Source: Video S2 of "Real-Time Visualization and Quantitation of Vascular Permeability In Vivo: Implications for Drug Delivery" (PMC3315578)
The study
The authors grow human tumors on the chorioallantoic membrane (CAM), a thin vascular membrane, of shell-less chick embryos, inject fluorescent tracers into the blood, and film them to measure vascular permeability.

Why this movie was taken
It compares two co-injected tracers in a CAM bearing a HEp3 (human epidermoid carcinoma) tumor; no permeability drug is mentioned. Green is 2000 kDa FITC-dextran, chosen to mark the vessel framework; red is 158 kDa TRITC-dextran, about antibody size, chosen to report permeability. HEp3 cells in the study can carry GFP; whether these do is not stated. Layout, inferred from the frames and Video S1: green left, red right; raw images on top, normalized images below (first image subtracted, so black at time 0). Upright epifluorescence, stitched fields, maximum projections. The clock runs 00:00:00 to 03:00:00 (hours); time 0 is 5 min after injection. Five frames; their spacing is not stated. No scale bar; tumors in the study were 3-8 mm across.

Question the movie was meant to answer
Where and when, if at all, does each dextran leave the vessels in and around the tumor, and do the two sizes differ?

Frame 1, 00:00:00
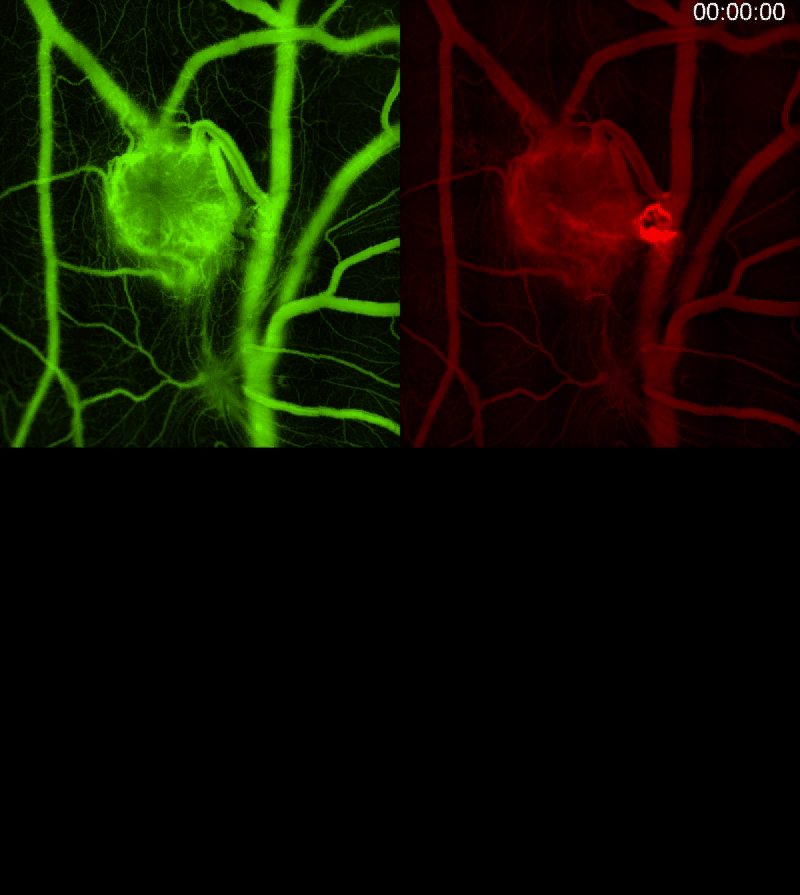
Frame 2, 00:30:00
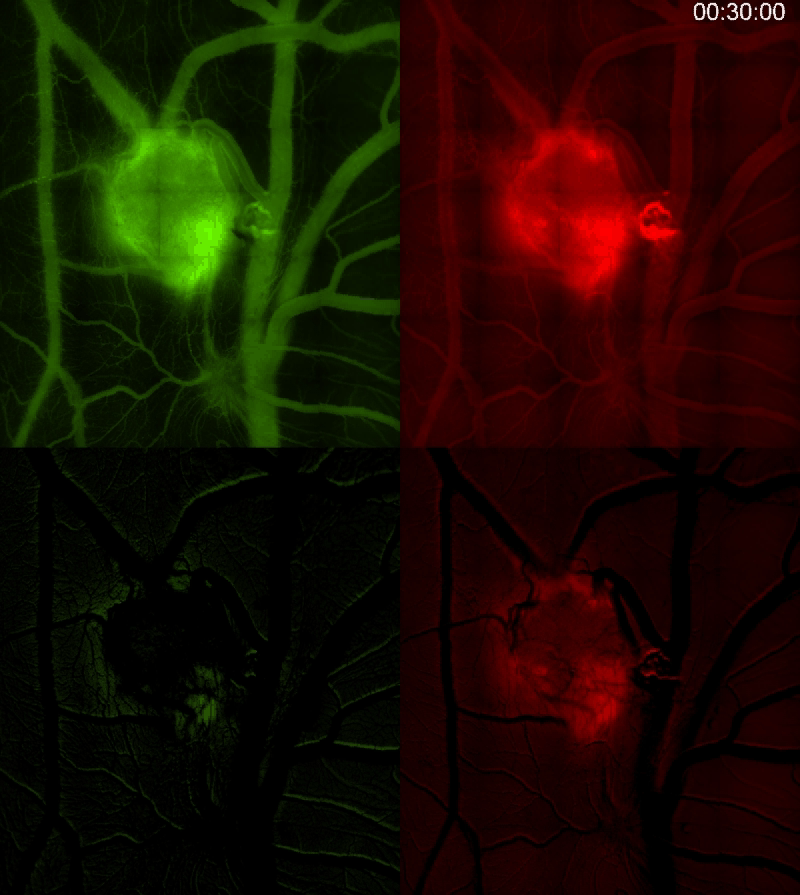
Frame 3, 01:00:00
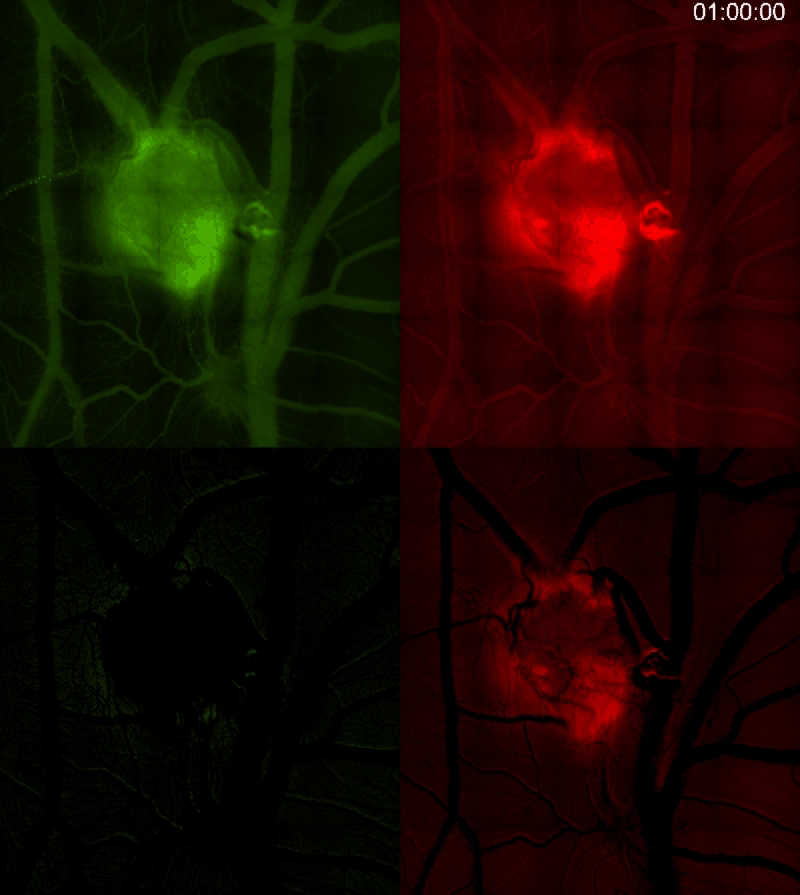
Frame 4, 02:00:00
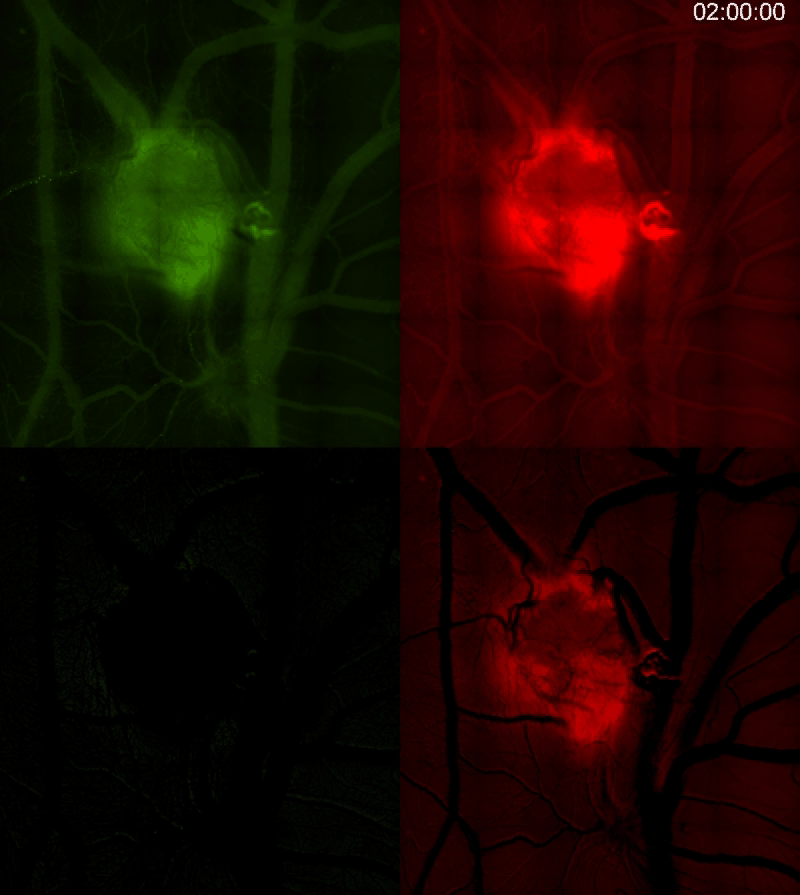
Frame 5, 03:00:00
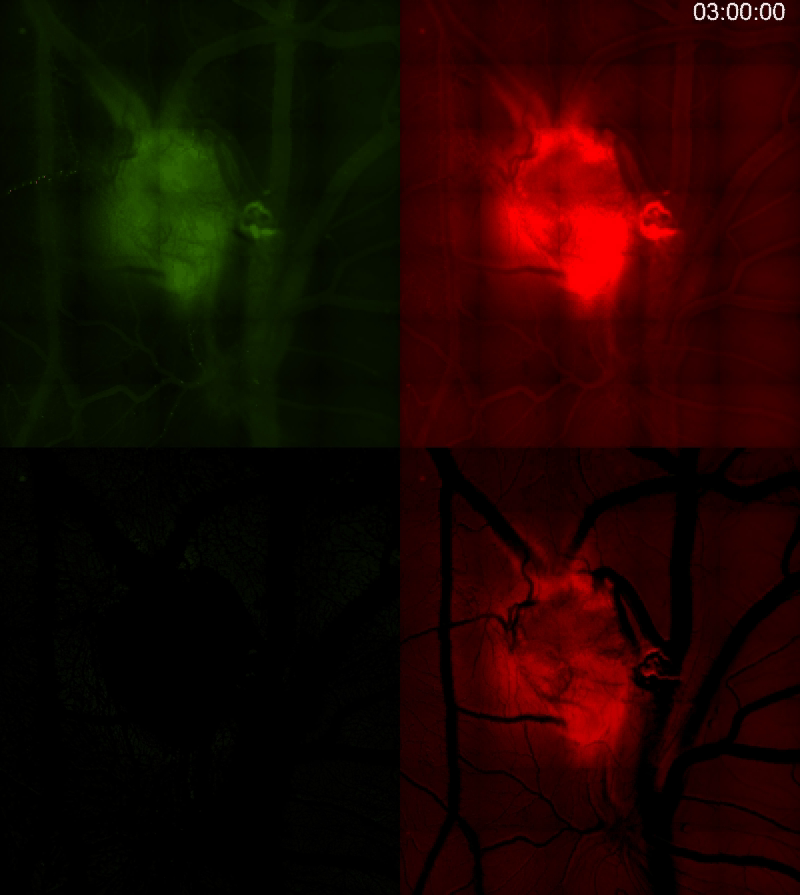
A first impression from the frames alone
The larger dextran's extravascular signal appears and then fades, while the smaller one's keeps growing. Seen: FITC gain in lobe and crescent at 00:30; the lobe's gain is nearly gone by 01:00, the crescent's lasts longer, and 158 kDa signal rises throughout. A trapped 2000 kDa molecule should drain more slowly, not faster. Inference: fluorescein is known to dim in acid whereas rhodamine dyes are much less pH sensitive, so an acidic tumor interstitium or uptake into endosomes could dim FITC without loss of dextran; the longer life of the crescent, in stroma outside the tumor, would fit a less acidic site. Alternatives are short FITC chains washing back out, falling plasma signal in overlapping vessels, and bleaching.

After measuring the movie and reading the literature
Large tracer's early vanishing is partly subtraction
The large green tracer's leak seems to vanish within an hour from part of the tumour largely because tracer is draining from the blood while the first image is subtracted, but the leaked signal also fades slowly for an unknown reason, and the movie gives no specific sign that tumour acidity is the cause.

What cannot be tested comes first. There is no pH-insensitive large tracer, unexposed field or fixed tissue, so the cause of any true loss of green is open. The evidence is one tumour with one lobe and one crescent; the early disappearance is absent from the only other testable movie (0 of 1).

The display is as described: normalised green in the lobe falls from 31.7 at 30 min to 5.2 at 1 h, and in the crescent from 24.5 to 15.4, while red rises (red lobe clipped from 2 h).

The panel is the raw image minus the first image, clipped at zero. Green leaves the blood fast: vessel signal is 42% by 30 min and 8% by 3 h. A region that began bright with blood therefore sinks below its starting value although leaked tracer remains. Of 98 small blocks that showed a gain at 30 min, 51 had lost it by 1 h, and all 51 still held more than half their plasma-subtracted signal. Another 239 of 337 leaky blocks never showed a gain. Lobe and crescent blocks kept equal shares at 1 h (0.90 and 0.89), although the display made them look opposite. This removes the argument that a lobe fading faster than stroma must be more acid.

Subtraction is not everything. If leaked dextran were never lost, the lobe should still show 15 units at 1 h, not 6, and the crescent 18 at 3 h, not 3. Extravascular green truly declines, by about half in both places and 35% over the tumour ellipse by 3 h. The crescent's late fade is mostly this. A similar late decline is seen in S3 (core 56 to 40, rim 59 to 29). Below the lobe the leak's edge holds while its centre fades, suggesting spread; the crescent shows no such outward shift. Bleaching, washout and degradation may add. Upper tumour tissue keeps more than stroma, against a simple acid-tumour account, unless tumour-cell GFP inflates it. The lobe's slightly larger loss by 3 h is the one measurement leaning towards acid.

In the paper's other HEp3 tumour, peritumoral green survives subtraction at 3 h. Figure 3C's flat FITC curves come from the same subtraction, so by inference they may understate large-dextran leak where starting plasma signal is high. A rising then falling tissue signal for 2000 kDa FITC-dextran is already described in mouse skin (PMC4368817). Verdict: early vanishing largely a subtraction artefact, over an ordinary slower decline of unknown cause.

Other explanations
Acid or endosomal quenching of FITC (about 10% as a material contributor): needs a pH-insensitive 2000 kDa tracer or pH imaging, not available. Against: equal lobe and crescent retention at 1 h; upper tumour retains more (0.70-0.96) than stroma (0.44-0.54) at 3 h, unless constant GFP inflates it. For: lobe loses slightly more than crescent by 3 h (0.39 v 0.47; 0.47 v 0.51 in blocks). Uniform mild acidification is not excluded.
Bleaching (about 50% contributor): needs an unexposed field or exposure data, not available. For: whole-tumour signal falls 6, 20, 13% per interval, about 3-5% per exposure if imaged every 15 min. Against: upper tumour and bright spot near the trunk lose little; plasma in S3 falls far less under the same stated protocol. No decisive tile pattern.
Outward spread (about 60% contributor): signal 25-35 px below the lobe holds (33 to 30, 16 to 18) as the centre falls 116 to 52. Against it as sole cause: the tumour-ellipse total also falls 35%, and the crescent profile fades at every position to its left without moving outwards.
Short chains or free dye washing out (about 25%): untested.
GFP in HEp3 cells: lines expressed GFP and Figure 4 shows bright green HEp3-GFP tumours; presence here unknown. It would inflate upper-tumour and, less, lobe estimates, not the stromal crescent.
Pure plasma artefact with no loss: rejected.

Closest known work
PMC3315578 (source, opened): same data and subtraction; averaged FITC flat, rise and fall not described.
PMC4368817 (opened, passages): nearest measured result. 70 and 2000 kDa FITC-dextran in mouse skin; signal in the extravascular mask peaks within 5 min and falls from about 10 min, continuing in controls without leak. Same: large-dextran tissue signal rising then falling. Differs: normal skin, minutes, electroporation, not two dyes in a CAM tumour.
PMC3615073 (opened, passages): transport model fitted to Dreher data; 2 MDa dextran plasma half-life 35 min, of the same order as the fall here. Differs: model; half-life rises with size, whereas here the larger FITC dextran fades faster in vessels than the smaller TRITC one, which goes against simple size-based clearance and leaves dye effects or red haze open.
Left as new: only the block-level demonstration that this movie's subtraction hides retained large dextran. Searches on FITC acid quenching found no direct match.

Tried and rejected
My first box-mean no-loss control overstated the artefact; replaced by the pixelwise clipped version. Two-compartment fits prefer loss of 0.65-1.4 per h over none but have few points. Regression on vascular and red-leak maps gave a falling leak term (0.89 to 0.59, whole field) but is confounded by spread. Ratio maps showed no decisive bleaching pattern. Far-stroma green rises then partly falls in two patches, stays up in one and only falls in another, so no field-wide claim.

